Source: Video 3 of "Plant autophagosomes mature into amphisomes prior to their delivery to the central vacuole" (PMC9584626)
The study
The authors work on autophagosomes, the double-membraned vesicles that carry cell material to the vacuole for recycling, and ask how they are handled after they form in plants. They study CFS1, a protein with FYVE and SYLF domains previously linked to autophagy.

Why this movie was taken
It is part of the live imaging of CFS1 alongside VPS23A, a subunit of the ESCRT-I complex, which is known to regulate endomembrane trafficking. Root epidermal cells (elongation zone) of 5-day-old Arabidopsis seedlings co-express GFP-CFS1 (green, UBQ promoter) and VPS23A-TagRFP (magenta, VPS23A promoter); overlapping signal looks white. Seedlings were kept for 1 h in medium with 150 mM NaCl to induce autophagy before imaging. Single panel, spinning disc confocal, both colours recorded at the same time by two cameras, one image per second; the printed clock runs from 1 s to 60 s. The file has more frames than time points, so some are repeats. Scale bar 10 µm.

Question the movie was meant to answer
Where are the CFS1 and VPS23A signals relative to each other, and how does each behave over one minute?

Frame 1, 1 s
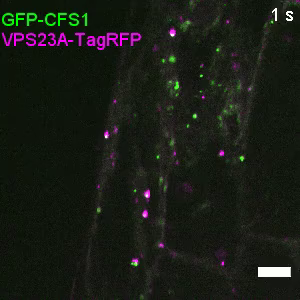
Elongating root epidermal cells are mostly central vacuole, so their organelles are confined to a thin cortical layer and to strands of cytoplasm. Autophagosomes form in that cytoplasm and must ultimately deliver their cargo to the vacuole. CFS1 is well placed to act on the way: FYVE domains typically bind PI3P, a lipid of both autophagic and late endosomal membranes, and SYLF domains can bind membranes and actin. VPS23A, in ESCRT-I, helps sort ubiquitinated cargo into the internal vesicles of multivesicular bodies. If the two proteins share a compartment and travel together, the autophagic and endosomal routes may meet before the vacuole.

After an hour of salt, both proteins sit mainly on discrete bodies over a weak diffuse background, and the two populations overlap only partly. Many small puncta carry CFS1 alone, especially in the upper cells, where some cluster or line the edge of a signal-poor space, perhaps a vacuole or nucleus. Others carry only VPS23A. A few large, bright VPS23A bodies also contain CFS1, and in one lower pair the signals lie side by side with partial overlap, which could mean adjoining organelles or separate domains of one. A single frame cannot distinguish stable association from chance proximity; shared movement would favour a physical link.

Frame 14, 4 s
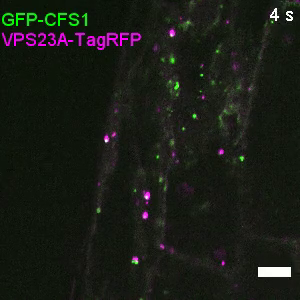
The bodies carrying both proteins are moving as units, the first sign that CFS1 and VPS23A are physically linked there. In the leftmost cell, one bright double-labelled body slides a little over 1 µm in 3 s and keeps its CFS1 signal. The lower pair shifts about 0.5 µm the opposite way, with both signals still in register, while the two large bodies above it in the same file edge toward it by a similar amount. These differing directions argue against whole-root drift.

Motion is local and uneven. One VPS23A-only punctum in the leftmost cell covers about 3 µm, and a CFS1-only punctum in the middle moves 1–2 µm while its brighter CFS1 neighbour stays put. A small VPS23A punctum also shows up just off the edge of the farther large body by 4 s. That suggests individual transport or tethering, probably on actin, the usual track for plant organelles, though streaming may contribute. Three seconds is too short to judge stability.

The side-by-side signals need caution: CFS1 is offset by about 0.3 µm the same way in several bodies, so camera misalignment could mimic separate domains.

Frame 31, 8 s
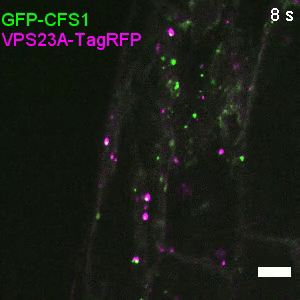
Small VPS23A carriers and the bodies holding both proteins share the same cytoplasm but travel very differently. In the leftmost cell, a VPS23A-only punctum beside the bright double-labelled body leaves it and runs about 7 µm along the cortical strand, fastest around 6 s, when its signal is drawn into streaks. A second punctum lies ahead of it, so their identities, or a split, are uncertain. The double-labelled body creeps less than 1 µm and keeps its CFS1, so the first punctum's closeness was only a brief encounter.

A CFS1-dominated body further along moves nearly 2 µm the same way, so streaming may carry the whole strand. The unequal speeds suggest that organelles differ in drag, tethering or, probably, myosin engagement with actin.

In the next file, the small VPS23A punctum pulls away from the farther large joint body and is about midway to the nearer one by 8 s, a carrier passing between two endosome-like bodies. It has no clear CFS1. Whether it budded from the farther body or only slid past is not resolved. The two large bodies drift together by about half a micrometre and the lower pair barely moves. Both signals persist in each, strengthening the case for a lasting association. The CFS1-lined space is essentially unchanged.

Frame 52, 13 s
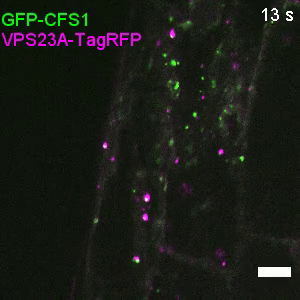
The bodies carrying both proteins keep them together, now over a full 13 s, while smaller carriers come and go around them. In the leftmost cell, the bright double-labelled body creeps another micrometre or so and still holds CFS1. The runner near it has slowed sharply, and two neighbouring VPS23A puncta become one; fusion, overlap or loss of focus would all look alike. Between the two large joint bodies, the small VPS23A carrier completes most of its crossing by 10 s, then hovers about 2 µm from the centre of the nearer body until 13 s, as if caught or tethered short of it.

In the lower pair, CFS1 edges from one corner of the VPS23A signal toward the other, a shift of only about 0.2 µm, while the offset in the large bodies above stays the same. Fixed camera misalignment cannot explain a change in one body alone, so this may be two tethered organelles, or one body with separate domains, beginning to turn.

In the upper cells, a small CFS1 punctum emerges beside a nearly stationary bright one, perhaps separating or just becoming resolved. A VPS23A punctum slides about 1.5 µm onto a faint CFS1 patch late in the interval; shared movement would be needed to call this docking.

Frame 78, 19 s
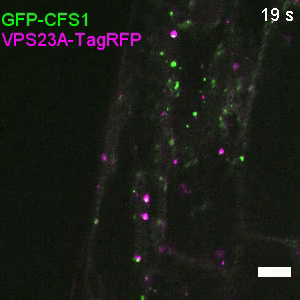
One joint body loses its CFS1 while the others keep theirs. In the leftmost cell, the double-labelled body holds nearly still until 15 s, then moves about 3.5 µm along the cortical strand. Its CFS1 falls first, to about half by 16 s while VPS23A is still at full strength; VPS23A drops only as the body moves, from 17 s. Simple sinking out of focus should dim both together, so it cannot be the whole story. CFS1 may have left, or a small CFS1 domain may have turned out of the focal plane ahead of the rest.

Other contacts also form and break. In the upper cells, the VPS23A punctum lies against a small CFS1 signal at 17–18 s, forming a short streak, then sits nearly 2 µm from it at 19 s, more like a passing encounter than docking; the cameras record together, so a time lag cannot explain the gap. The small VPS23A carrier between the large bodies touches the nearer one at 15 s and is no longer distinct from 16 s. It may have docked or fused, but it could also be hidden in the bright signal or out of focus. To one side of the large bodies, a faint VPS23A carrier closes on a small CFS1 punctum, from almost 3 µm to about 1.5 µm.

The large bodies and the lower pair keep both proteins. Near the bright CFS1 punctum, the small neighbour moves 1–2 µm away, now clearly a separate carrier, though its origin remains uncertain.

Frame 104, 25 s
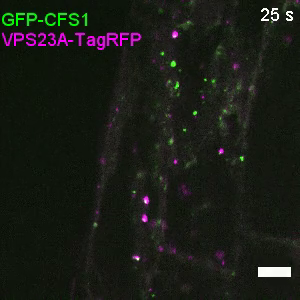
The large joint bodies have now kept both proteins for 25 s, which makes chance overlap unlikely there. They drift 0.3–0.6 µm in the same direction, suggesting shared cytoplasmic flow or a common tether. The lower pair barely travels, yet its CFS1 moves onto the VPS23A signal and toward one end of it. The CFS1-only edge is lost as overlap increases, which fits turning, though closer apposition of two organelles would look similar.

Small carriers stay beside each other without joining. The CFS1 punctum next to the large bodies and its faint VPS23A neighbour are within about 1–1.5 µm of each other from 20 s on. In the upper cells, the VPS23A punctum that had parted from its CFS1 partner meets it again at about 21–23 s, then separates, so these two touch repeatedly rather than dock.

In the leftmost cell, the body that lost CFS1 creeps another micrometre or so; its VPS23A fades further and CFS1 does not return. From about 22 s, a small VPS23A punctum follows the CFS1-dominated body along the cortical strand. They remain nearly 4 µm apart at 25 s, so this is traffic on the same route, not contact.

A small upper CFS1 carrier moves about 1.5 µm without VPS23A, while brighter CFS1 bodies nearby hardly move. CFS1 therefore also travels on compartments with no detectable VPS23A.

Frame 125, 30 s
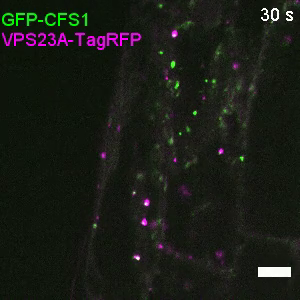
A small carrier pair beside the two large bodies gives the clearest change in CFS1–VPS23A overlap here. Until about 27 s its CFS1 sits roughly 1 µm from a faint VPS23A signal; from 28 s the signals coincide, with only a slight offset by 30 s. This could be docking, or a single body turning end-on. Two seconds of overlap cannot establish fusion.

The large bodies drift about 1 µm in the same direction and keep both proteins, and the lower pair remains joined, extending those associations to 30 s.

In the leftmost cell, VPS23A brightens again on what is probably the earlier dimmed body, but CFS1 does not return. That fits the earlier order, in which CFS1 faded first, and makes CFS1 loss more plausible than defocus, unless another VPS23A carrier replaced or joined it. The follower has closed to about 2.5 µm from the CFS1-dominated body, still without contact.

In the middle, a CFS1 punctum elongates briefly at 26 s, and from 27 s a second one is visible about 4 µm away, then moves past it; neither has detectable VPS23A. The gap on first appearance makes entry into focus more likely than a split.

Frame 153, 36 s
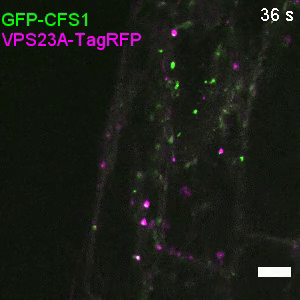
The small carriers near the two large bodies come apart: their CFS1 and VPS23A signals begin to separate at 31 s and are more than 3 µm apart by 36 s. They had kept within about 1.5 µm of each other for over 10 s but overlapped for only 2–3 s. This argues against fusion or a single turning body, and favours separate carriers that were loosely tethered or simply lingering side by side.

In the leftmost cell, the VPS23A follower reaches the CFS1-dominated body. It is lost against it at 31–33 s, when that body shows extra VPS23A signal, and a VPS23A punctum is again visible 1.5–2 µm away at 34–36 s. They are therefore in contact or nearly so, without merging. Further up, the VPS23A body that lost CFS1 moves nearly 3 µm, mostly by 32 s, and still shows none.

By contrast, the large bodies move about half a micrometre or less and keep both proteins, and the lower pair remains joined while its CFS1 side shifts again. Stable joint compartments thus coexist with shorter encounters. One CFS1-only punctum near the middle disappears by 32 s, probably leaving focus.

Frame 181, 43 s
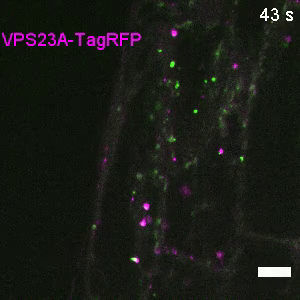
The lower CFS1–VPS23A pair gives its clearest view yet of two joined parts. From about 38 s, CFS1 extends outward on one flank while VPS23A holds the other, and the pair shifts less than 1 µm. Both signals brighten together, so turning side-on or rising into focus is enough to explain this, without new CFS1 recruitment.

In an upper cell the opposite happens: a large VPS23A body that hardly moves loses about half of its CFS1 signal between 36 and 40 s and does not regain it by 43 s, while its VPS23A is nearly unchanged. The same body's CFS1 had dimmed and recovered in the first 20 s, so a small CFS1 domain turning away is as plausible as release. The two large bodies in the lower file keep both proteins and draw about half a micrometre closer. A dim VPS23A compartment closes against one of them, with no sign of fusion.

A CFS1-only carrier in the middle moves about 2 µm to the edge of a larger CFS1 body and touches it by 41–43 s, so CFS1 compartments also meet each other without obvious VPS23A.

In the leftmost cell, the VPS23A punctum stays about 1.5 µm from the CFS1-dominated body through 43 s, brightest at 38 s. If it is the follower, this contact has lasted about 12 s, still without merging. The VPS23A body further up fades, still without detectable CFS1.

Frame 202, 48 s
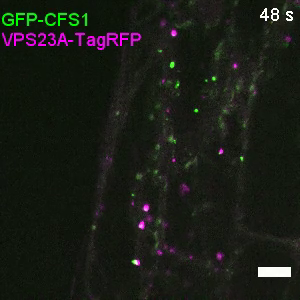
Longer-lasting joint bodies persist to 48 s, while looser contacts around them come undone. In the leftmost cell, the VPS23A punctum that had stayed against the CFS1-dominated body leaves it abruptly: their spacing goes from about 1.5 to nearly 4 µm between 43 and 44 s, and VPS23A signal lies over 4 µm off by 48 s. Even a contact of some 12 s was therefore not stable docking. The dim VPS23A compartment that had closed against one large body now sits about 1 µm further away, so that meeting did not lead to fusion either.

The large bodies, the lower pair and the small CFS1 and VPS23A carriers nearby all shift the same way, by roughly 0.3–1 µm, but their spacings change. Probably slow streaming carries them, with tethering or drag making some lag. The lower pair becomes more compact and brighter in both proteins together, which fits turning and rising into focus rather than CFS1 recruitment. The farther large body still carries CFS1, but that signal is down by about a third from the start, with little change in VPS23A.

By contrast, the small CFS1 carrier in the middle still touches the larger CFS1 body, though both remain distinguishable. A VPS23A body appears in an upper cell around 47 s, probably entering focus.

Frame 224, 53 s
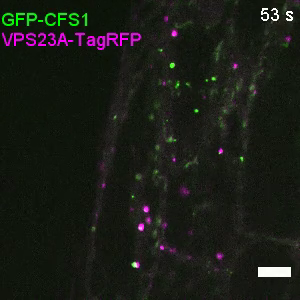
The farther large body is losing CFS1 while its nearer neighbour gains it. By 53 s the farther one's CFS1 has fallen by about a third since 48 s, to half its starting level, and its VPS23A by only about a tenth; bleaching is far slower than this in CFS1-only bodies nearby. The nearer body's CFS1 rises over the same period. Release or turning could lower one and recruitment, turning or focus could raise the other; nothing is seen passing between them.

The two large bodies drift about 0.4 µm and the lower pair about 0.8 µm the same way, so slow streaming may carry them but not as one unit. The lower pair keeps CFS1 on one flank and VPS23A on the other, with a little rounding. The dim VPS23A compartment between the large bodies sharpens by 52–53 s, probably rising into focus, but fuses with neither.

The VPS23A punctum of the nearby small pair moves about 2 µm and fades, while its former CFS1 neighbour shifts only about 0.5 µm. In the leftmost cell, a VPS23A punctum sharpens without detectable CFS1, far from the nearly stationary CFS1-dominated body; its identity is uncertain. In an upper cell, a small CFS1 punctum appears about 2 µm beside an elongated CFS1 body at 51–52 s and moves off, perhaps budding from it or entering focus.

In the middle, the small CFS1 carrier still touches its larger partner after about 10 s, but changes position along its edge. That suggests tethering without visible merger.

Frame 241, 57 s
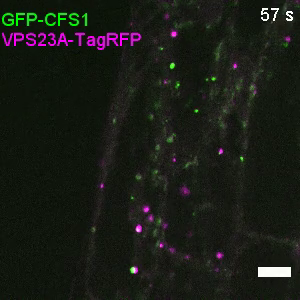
The farther large body has now lost nearly all detectable CFS1. By 57 s its remaining signal is no more than VPS23A-only bodies show, although its VPS23A is still strong and it has not moved since 53 s. Selective CFS1 release is plausible, but a CFS1 domain turning out of the focal plane is not excluded, since VPS23A also dims somewhat. Its nearer neighbour, by contrast, carries more CFS1 than at any earlier time.

The remaining joint bodies move independently. The lower pair travels about 1.6 µm along the cell while the nearer large body moves about 1 µm, and the dim VPS23A compartment shifts about 1 µm the opposite way, widening its gap from that body. This weakens my idea that shared streaming alone carried the group; individual tethers or intermittent myosin pulling probably contribute. The lower pair becomes more compact, but CFS1 stays on one flank and VPS23A on the other, so the link holds during transport.

CFS1-only carriers remain mobile too. In the middle, the small one moves about 1.5–2 µm around its larger CFS1 partner without visibly merging. In the upper cells, what is probably one CFS1 punctum jumps 3–4 µm by 54 s, slows short of a stationary CFS1 body, then disappears by 57 s, perhaps leaving focus. Neither shows detectable VPS23A.

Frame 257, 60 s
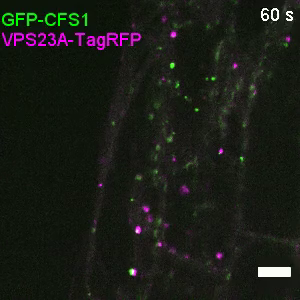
The lower pair and the nearer large body end the minute as joint compartments. The lower pair creeps about 0.6 µm along the cell with CFS1 on one flank, VPS23A on the other and overlap between, and the nearer large body follows by about 0.4 µm. The farther large body stays put and remains a VPS23A body without clear CFS1, and the large body in an upper cell is also close to CFS1-negative.

In the upper cells, a small CFS1 punctum shows up at 59 s about 3 µm from the stationary CFS1 body and is about 5 µm away by 60 s. It is probably the carrier that vanished earlier, returning to focus and reversing, though budding from the stationary body is possible. It carries no detectable VPS23A. In the leftmost cell, a faint VPS23A punctum appears 2–3 µm from the CFS1-dominated body without touching it.

Over 60 s, then, only a few bodies hold both proteins throughout, probably where autophagic and endosomal membranes meet. Others keep VPS23A but lose visible CFS1 within the minute, and most small carriers meet without merging. Without an autophagosome marker, amphisome identity remains inference, and the movie shows no vacuolar delivery.

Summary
In salt-treated root epidermal cells, autophagosomes and endosomes share a thin cytoplasm beside the central vacuole, where their routes may meet. CFS1 and VPS23A occupy partly overlapping sets of compartments there from 1 s to 60 s. The lower joint pair drifts about 1 µm one way until 30 s, then over 4 µm back by 60 s, keeping both proteins while CFS1 changes flank. The nearer large body moves about 5 µm and stays double-labelled, its CFS1 rising after about 42 s.

Other joint bodies keep VPS23A but lose visible CFS1: one in the leftmost cell between about 13 and 17 s, a nearly stationary one in an upper cell between about 34 and 39 s, and the farther large body gradually, to background by 57 s. Small carriers run, pause and meet for seconds, as at 28–30 s and 31–43 s. One VPS23A carrier crosses from the farther to the nearer large body and disappears against it at 15–16 s, but no fusion is confirmed. Independent directions and speeds suggest tethers and probably actin–myosin transport alongside streaming.

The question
The movie answers this partly. CFS1 and VPS23A clearly colocalise on a minority of bodies, while many puncta show only one. The lower pair and the nearer large body keep both signals at 1, 13, 30, 48 and 60 s while moving, which supports physical association over chance overlap. This agrees with earlier work, in which CFS1 interacts with the ESCRT-I subunit ELC (another name for VPS23A) and partly colocalises with it on late endosomes (PMC5561093). Elsewhere the association is lost or brief. A constant CFS1 offset of about 0.3 µm on the large bodies probably reflects camera alignment, so it is not evidence for separate domains; only the lower pair, where the offset changes, argues for two joined parts. The movie cannot identify amphisomes, direct protein binding or delivery to the vacuole.

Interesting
1. CFS1 switches flank on the lower pair (1, 30, 48 s), passing through near-complete overlap at about 25–30 s, so a polarised or tethered structure may be turning. I am fairly sure of the change, since fixed camera misalignment cannot cause it, but unsure of the structure. Adding an ATG8 marker, with super-resolution imaging or correlative electron microscopy, would test it.

2. Three VPS23A bodies lose CFS1, each before or much more than they lose VPS23A, so bleaching or joint defocus cannot be the whole cause. CFS1 binds PI3P (PMC5561093), so it might leave as the compartment matures and PI3P turns over. Confidence is moderate that CFS1 falls selectively and low about why: on the upper body it dimmed and returned once in the first 20 s, as a turning CFS1 domain would. Fast volumetric tracking with a PI3P sensor would help.

3. Some CFS1 bodies lack detectable VPS23A throughout, including a nearly immobile one beside the right-hand cell edge. They could be autophagosomes before endosomal contact; in the companion movie under the same salt treatment, many CFS1 bodies also carry ATG8A. Their persistence is clear, but their identity here is a guess, and UBQ-driven expression could contribute. Native-promoter CFS1 with ATG8, in normal and autophagy-deficient plants, would test this.

4. CFS1's SYLF domain binds actin as well as PI3P (PMC5561093), so CFS1 could help tether these bodies to their tracks. That is only a guess here: actin is not labelled, and bodies with and without CFS1 both move. Imaging with an actin marker and a SYLF mutant would test it.

